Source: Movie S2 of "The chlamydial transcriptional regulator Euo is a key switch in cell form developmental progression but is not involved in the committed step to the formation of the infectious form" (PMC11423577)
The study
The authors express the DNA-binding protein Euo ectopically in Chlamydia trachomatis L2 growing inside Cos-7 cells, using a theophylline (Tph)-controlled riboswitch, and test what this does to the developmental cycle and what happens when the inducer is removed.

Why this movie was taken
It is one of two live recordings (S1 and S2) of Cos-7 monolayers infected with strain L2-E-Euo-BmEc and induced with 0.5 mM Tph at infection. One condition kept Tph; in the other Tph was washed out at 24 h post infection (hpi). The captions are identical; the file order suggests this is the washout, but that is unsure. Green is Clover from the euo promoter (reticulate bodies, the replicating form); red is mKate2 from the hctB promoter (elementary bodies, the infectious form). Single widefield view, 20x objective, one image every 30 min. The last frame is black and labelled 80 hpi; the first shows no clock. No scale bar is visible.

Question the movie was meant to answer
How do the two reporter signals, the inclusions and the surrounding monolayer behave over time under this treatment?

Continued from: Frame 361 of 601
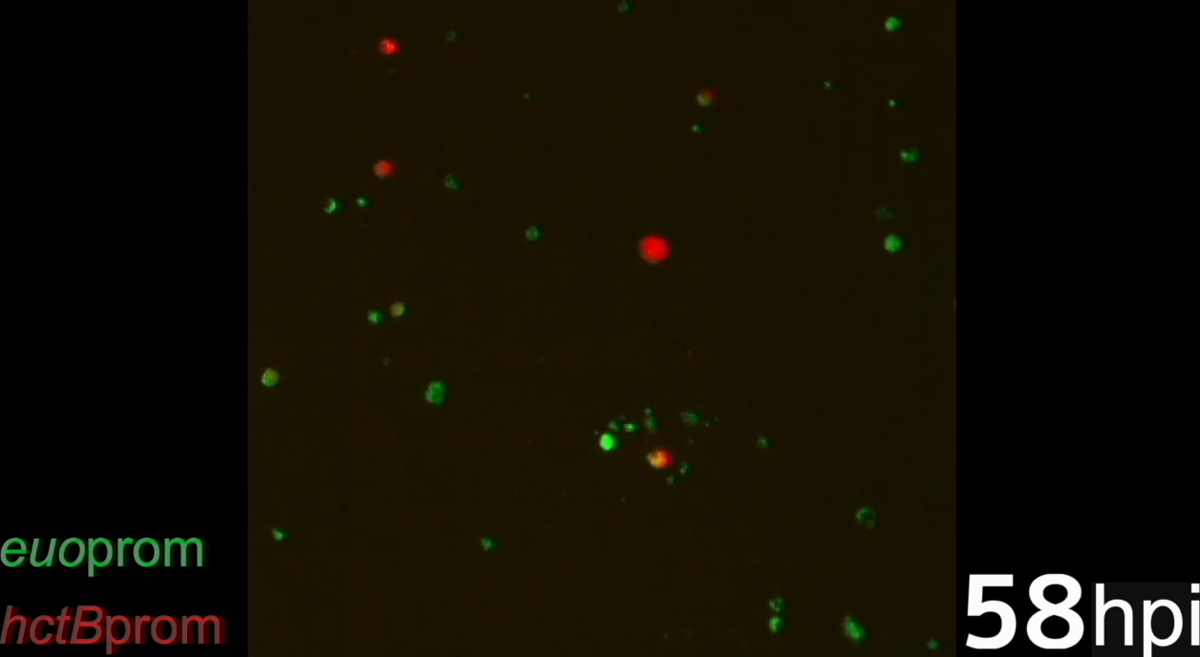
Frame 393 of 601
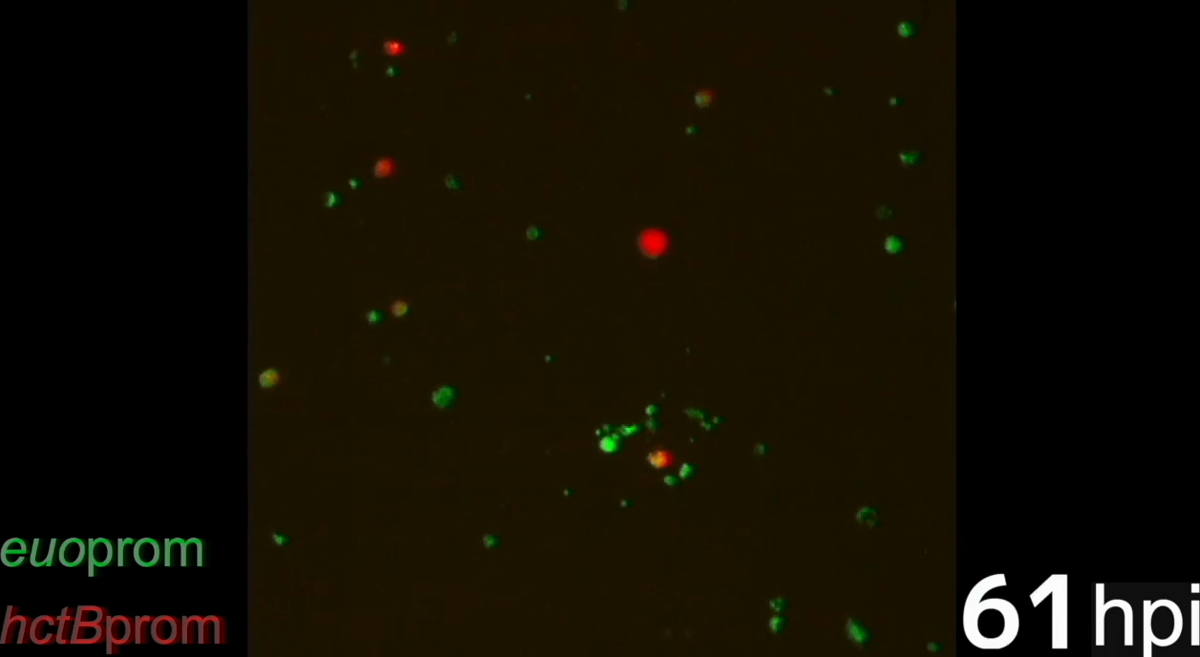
The second round of infection is now firmly established: the Clover-only satellites around the mixed inclusion keep brightening and enlarging. The two just beside it turn from faint specks at 58 hpi into distinct bodies by 61 hpi, and isolated ones emerge farther out. Sustained growth in many separate spots fits RBs multiplying in newly infected cells far better than debris, and implies that some EBs made here were infectious. None shows clear mKate2, as expected for inclusions this young.

A second focus is probably forming beside the upper converter, where faint Clover-only spots visible from about 58-59 hpi strengthen. They follow that inclusion's abrupt loss of mKate2 at 50 hpi by 8-9 h, a little early for new RBs to become detectable, but the place and order fit a release from it. Both suspected parents keep a shrinking residue of mKate2, so any release was incomplete. By contrast, the large central inclusion has kept its mKate2 and has no comparable ring of satellites.

The late converters on the left stay mixed, with more mKate2; most other bodies are unchanged.

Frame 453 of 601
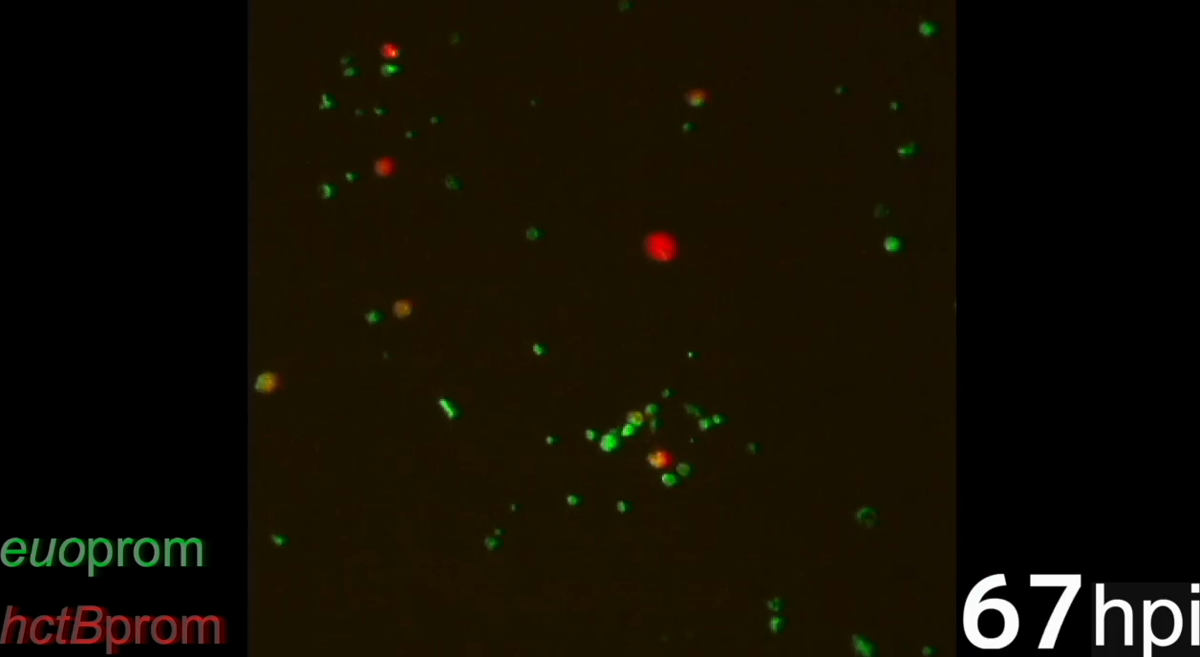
The second round of infection is spreading, and the suspected focus beside the upper converter is now well supported. Several Clover-only spots emerge around that converter at about 64-66 hpi, and the one just beneath it enlarges, so RBs are probably multiplying in newly infected neighbours. These spots appear 14-15 h after its loss of mKate2 at 50 hpi, the lag expected for euo-driven signal after EB entry. Around the mixed inclusion, outlying specks also grow into distinct bodies. The large central inclusion, which has lost nothing, still has no such ring.

One body among the satellites near the bright Clover-only inclusion looks mixed by 66-67 hpi. It could be a second-round inclusion starting to make EBs, about 22 h after the release at 44-45 hpi, but it appears fairly abruptly, so a rounding or autofluorescent host cell remains possible. The satellite closest to the mixed inclusion loses over half its Clover at 65-66 hpi without gaining mKate2, probably by rupture or death of its host cell. The other satellites stay Clover-only, as expected of young inclusions.

The late converter near the top gains a little mKate2. The broad Clover-only body on the left contracts into a compact rod between 64 and 66 hpi while its total Clover stays about the same, more like a tilting host cell than bacterial growth or loss.

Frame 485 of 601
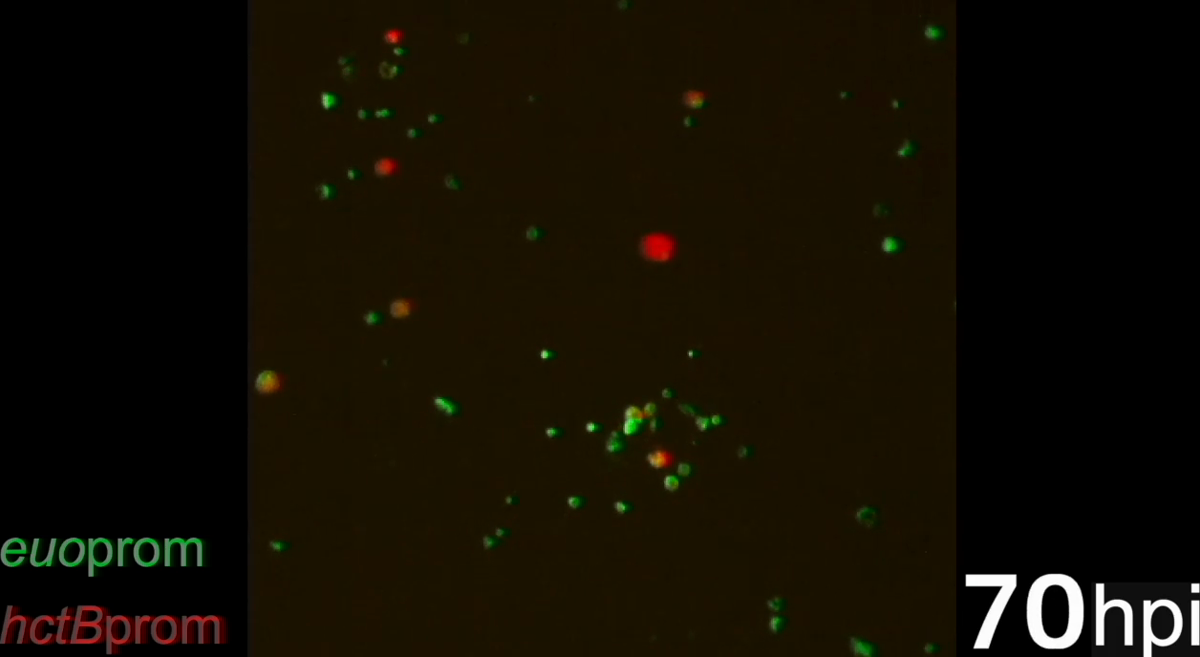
Second-round inclusions persist, and some are probably approaching EB formation. The mixed body among the satellites keeps both reporters to 70 hpi, and a neighbour may be gaining mKate2, so conversion is now likelier than a passing change in a host cell, though their crowding leaves doubt. Most other satellites stay Clover-only, consistent with RB-dominated growth, and those around the upper converter roughly double or triple in Clover as their RBs multiply.

Two Clover-only bodies lose signal without gaining mKate2, so this is not conversion. The bright inclusion among the satellites loses half its Clover within one imaging interval at about 67 hpi and never regains it, and the one beneath the upper converter becomes dim and ring-like by about 68 hpi after losing more than half. Rupture with loss of bacteria is the likeliest cause, since flattening alone would spread the signal without removing it. Other small bodies become compact and bright within an hour, too fast for RB growth alone and more like host-cell rounding. The left rod shortens, lengthens and shortens again, favouring a tilting cell over one-way collapse.

The central inclusion remains intact, still without a satellite ring.

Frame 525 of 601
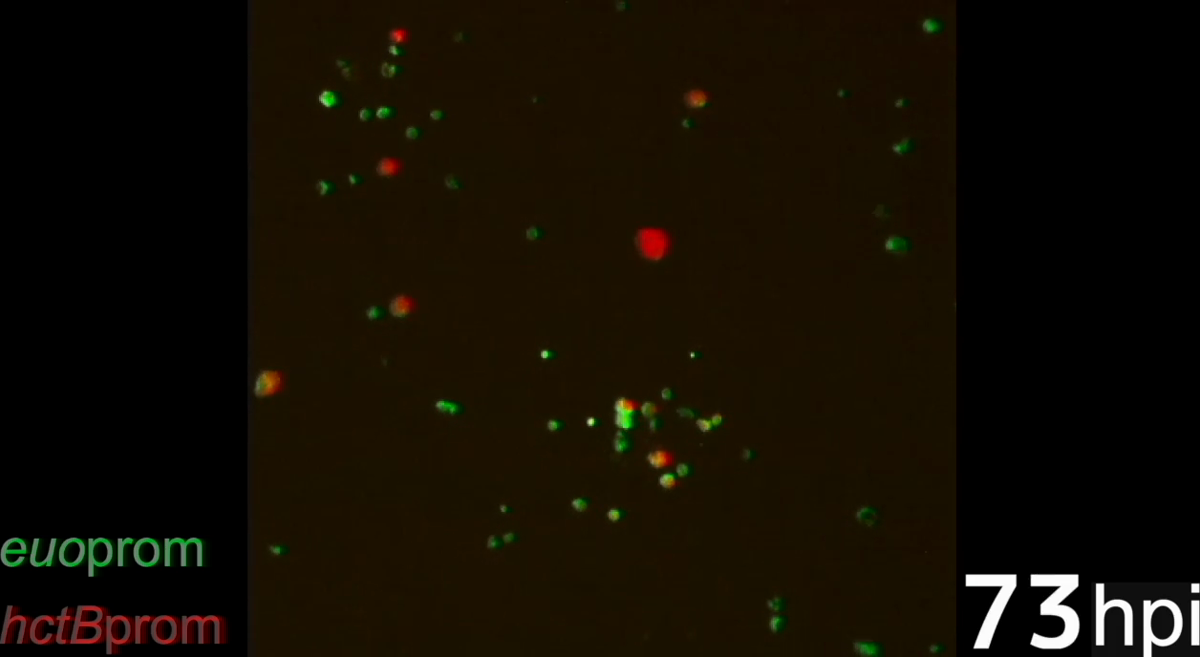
Second-round inclusions are now moving into EB formation. Around the mixed inclusion, the satellite I suspected gains a distinct mKate2 side by 72-73 hpi, and several others, including the one just beneath the parent, shift gradually from Clover-only toward a mixed signal, their mKate2 rising relative to Clover from about 70-71 hpi. Such graded change in several separate inclusions makes sudden host-cell rounding or autofluorescence less likely. If their EBs left the mixed inclusion at 44-45 hpi, they are roughly 26-28 hours old, close to the 22-24 h at which hctB-driven signal is first detected without Euo induction (PMC10134819). Inclusions founded without theophylline would be expected to do this, and the mKate2-free companion recording supports the same reading, that this is the washout.

The late converters also advance: the two on the left and the one near the top gain mKate2 while keeping some Clover. Around the upper converter, satellites stay Clover-only and keep growing, as expected of a focus founded about 5 h later. The central inclusion changes outline without lysing or gaining satellites. A bright Clover-only body near the right edge abruptly broadens at 73 hpi and loses over a third of its Clover, more like rupture than a bacterial switch.

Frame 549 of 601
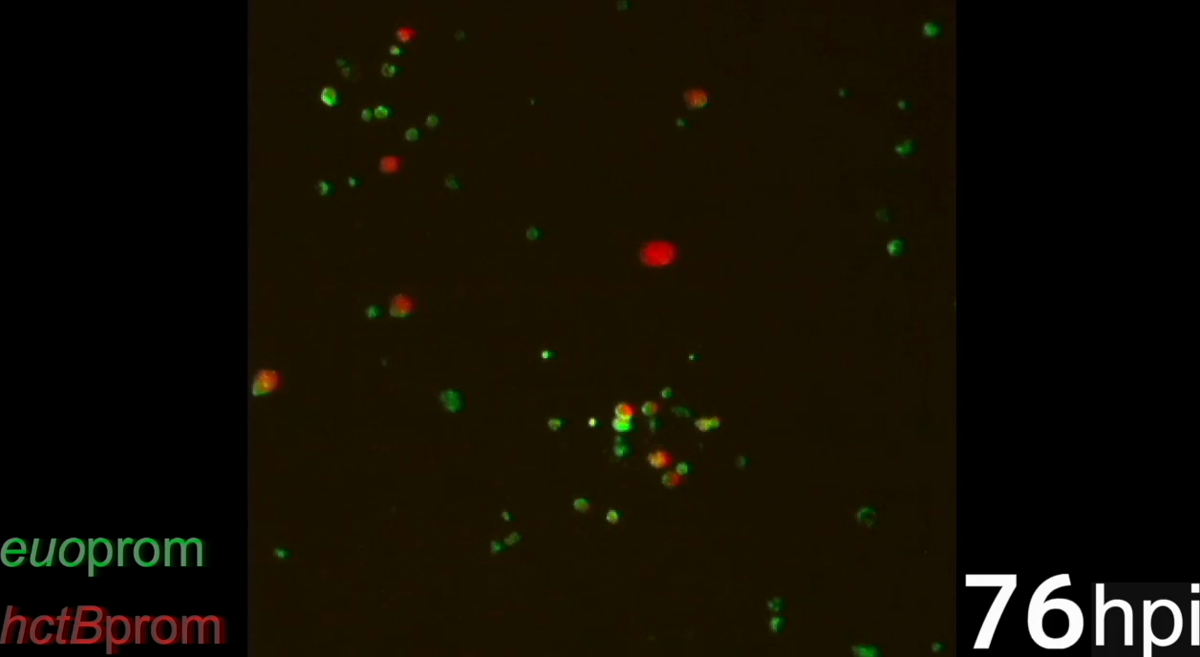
Second-round inclusions keep moving into EB formation, and one of them seems to break. The satellite just beneath the mixed inclusion, evenly mixed until then, loses more than half its Clover between 74 and 75 hpi while keeping most of its mKate2, leaving a dim disc with a distinct mKate2 side. Conversion of RBs would not remove that much stable Clover within an hour, so loss of its Clover-bright bacteria through partial rupture is likelier. Elsewhere in the cluster mKate2 still rises gradually, with Clover retained, so RBs probably persist beside the new EBs. The late converter at the left edge also gains mKate2. Satellites around the upper converter remain Clover-dominated, so that focus still lags.

Other changes look like host-cell behaviour. The rod on the left abruptly reopens into a broad, dimmer body at about 75 hpi with little loss of total Clover, which fits a tilting or respreading cell. The right-edge body that broadened at 73 hpi becomes compact again but does not regain its lost Clover.

The central inclusion shifts slightly and flattens into an oval while keeping its strong mKate2, so its host cell has probably reshaped without lysing. It still has no satellite ring, so its many presumed EBs appear to remain trapped.

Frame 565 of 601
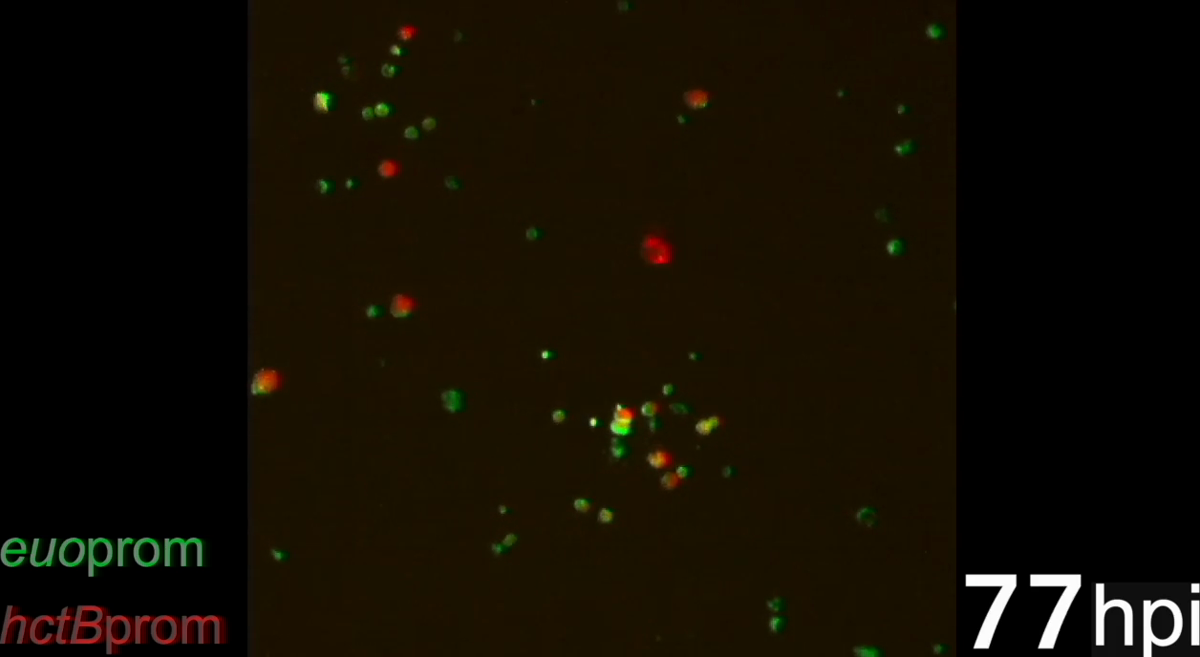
The central EB-filled inclusion is probably beginning to break open. It rounds up from its oval shape during 76 hpi while keeping strong, even mKate2, then by 77 hpi abruptly loses about a third of its mKate2 and turns patchy, with a dark gap, one bright remnant and a faint haze at its upper edge. Gradual repression of hctB would not clear a stable reporter that quickly, so loss of bacteria or soluble mKate2 through a ruptured membrane fits better, and it resembles the sudden losses seen in the mixed inclusion at 44-45 hpi and the upper converter at 50. Host-cell collapse or a tilt out of focus could look similar, so persistent loss is needed to call it lysis. If confirmed, its presumed EBs are no longer fully trapped, as I described them last time.

Elsewhere the second-round inclusions near the mixed parent hold or slowly strengthen their mixed signals. In the focus beside the upper converter, the bright satellite and one other show a first, slight rise in mKate2 relative to Clover, about 27 h after the release suspected there; it is too small to call conversion. A faint Clover-only body at the cluster's outer edge moves steadily toward it, more like host-cell movement than bacterial growth.

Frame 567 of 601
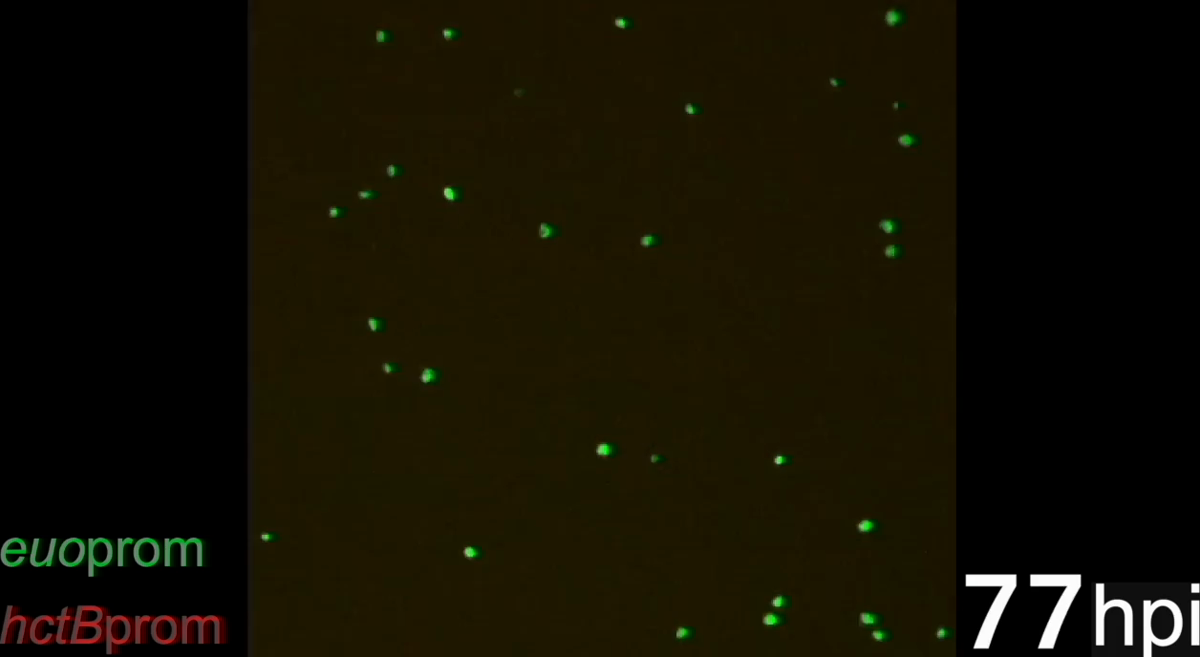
The bacteria almost certainly did not do this: the movie has cut from 77 hpi to a much earlier image of the same field, with the clock left unchanged. Every mKate2 signal vanishes at once, along with the crowded second-round satellites. No synchronous biology would do that within one clock reading, because a stable reporter cannot be repressed away that fast, and simultaneous lysis would not leave compact Clover-only bodies in place of the EB-filled inclusions. Loss of the mKate2 channel alone would not remove the satellites either.

The layout matches the movie's opening closely, with nearly every body there having a partner here, and the central and mixed inclusions are present as small Clover-only spots. This image is probably earlier still, because about a third of its compact, bright inclusions are dim, diffuse or missing in the opening view. That suggests that many of the dim bodies were once real inclusions that lost Clover by about 25 hpi, perhaps by rupture, and were not simply autofluorescent dead cells. As a contrast it summarises the infection: uniform Clover-only inclusions, then a minority making EBs, then satellites around probable sources.

The rupture I suspected in the central inclusion remains unconfirmed, since this image cannot show its aftermath.

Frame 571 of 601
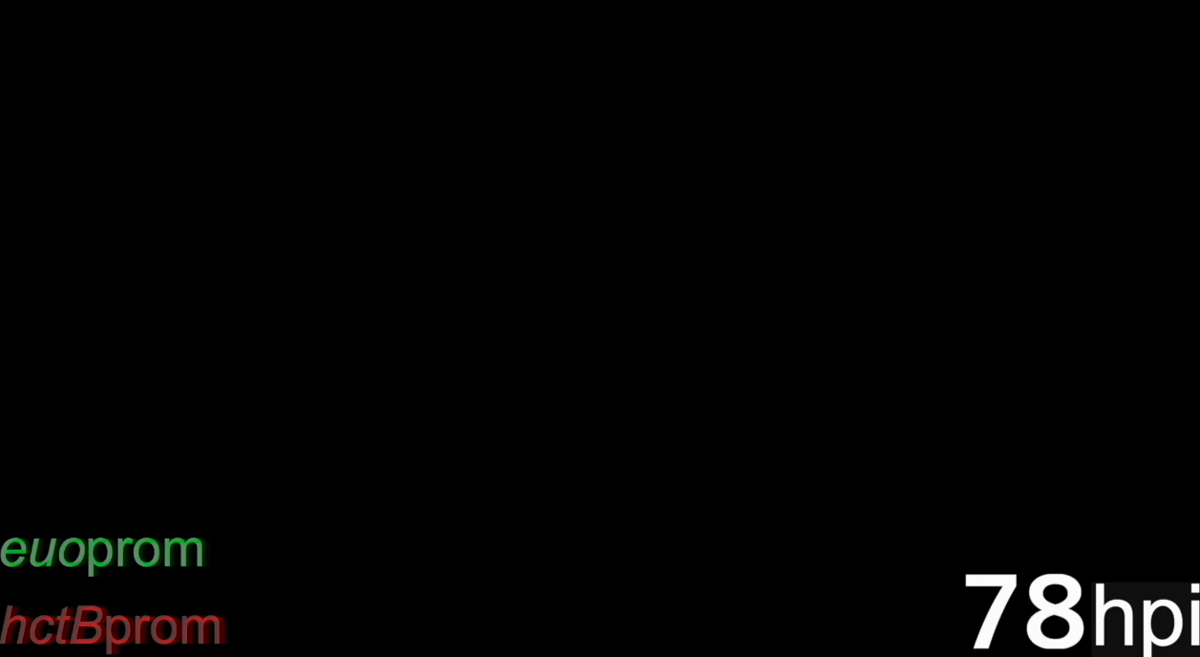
The bacteria and host cells cannot be followed past this point. Both reporters and the faint background glow of the whole field vanish together while the clock runs on to 78 hpi, so the image has ended; this is not mass lysis or promoter shutdown, which would leave the background in place. The early-looking image did not change before it disappeared, which fits the inserted frame I suspected. The clock evidently runs independently of the picture, so the infection is documented only to about 77 hpi.

The central inclusion's possible rupture therefore stays unresolved, as does the fate of the second-round inclusions that were making EBs. The bacteria's last clear state was mixed: a minority of first-round inclusions had converted, two of them had lost content and gained satellites, and many Clover-only bodies never gained mKate2. The companion recording, from the same strain, stays free of mKate2 and of satellite growth throughout, so continued theophylline probably belongs to it and this movie shows uneven recovery after washout. The captions do not state which is which.

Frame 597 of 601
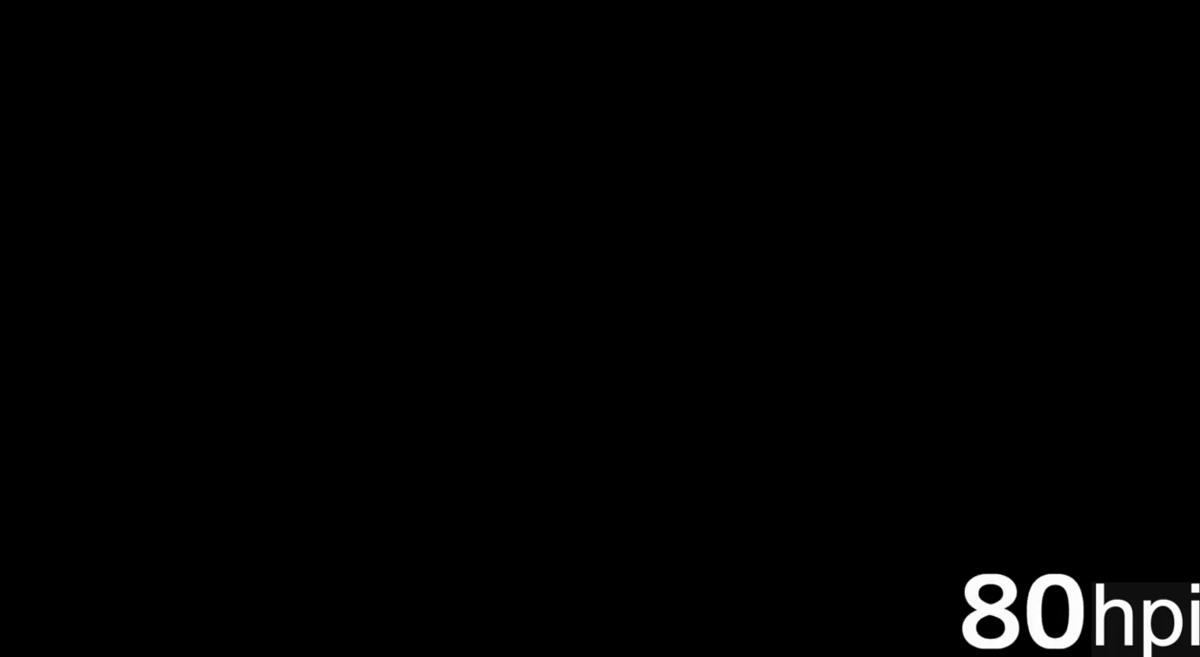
The bacteria and their host cells leave no evidence between 78 and 80 hpi: the field stays empty of both reporters and of background glow while only the promoter labels fade and the clock runs on. This is the movie's closing sequence, so it cannot be read as loss of euo or hctB promoter activity, clearance of the infection or destruction of the monolayer.

The last interpretable state therefore remains that near 77 hpi. Four first-round inclusions had made EBs by 35 hpi, and three that became visible only after 35 hpi had followed from about 52-55. Satellites around the two converters that had abruptly lost content grew as RB-dominated inclusions, several of which then gained mKate2. That sequence shows that the block to EB formation, if Euo imposed it, was not permanent in these inclusions, and probably that their EBs were infectious. Since the companion recording never shows mKate2, washout probably lifted the block; the central inclusion's possible rupture stays unresolved.

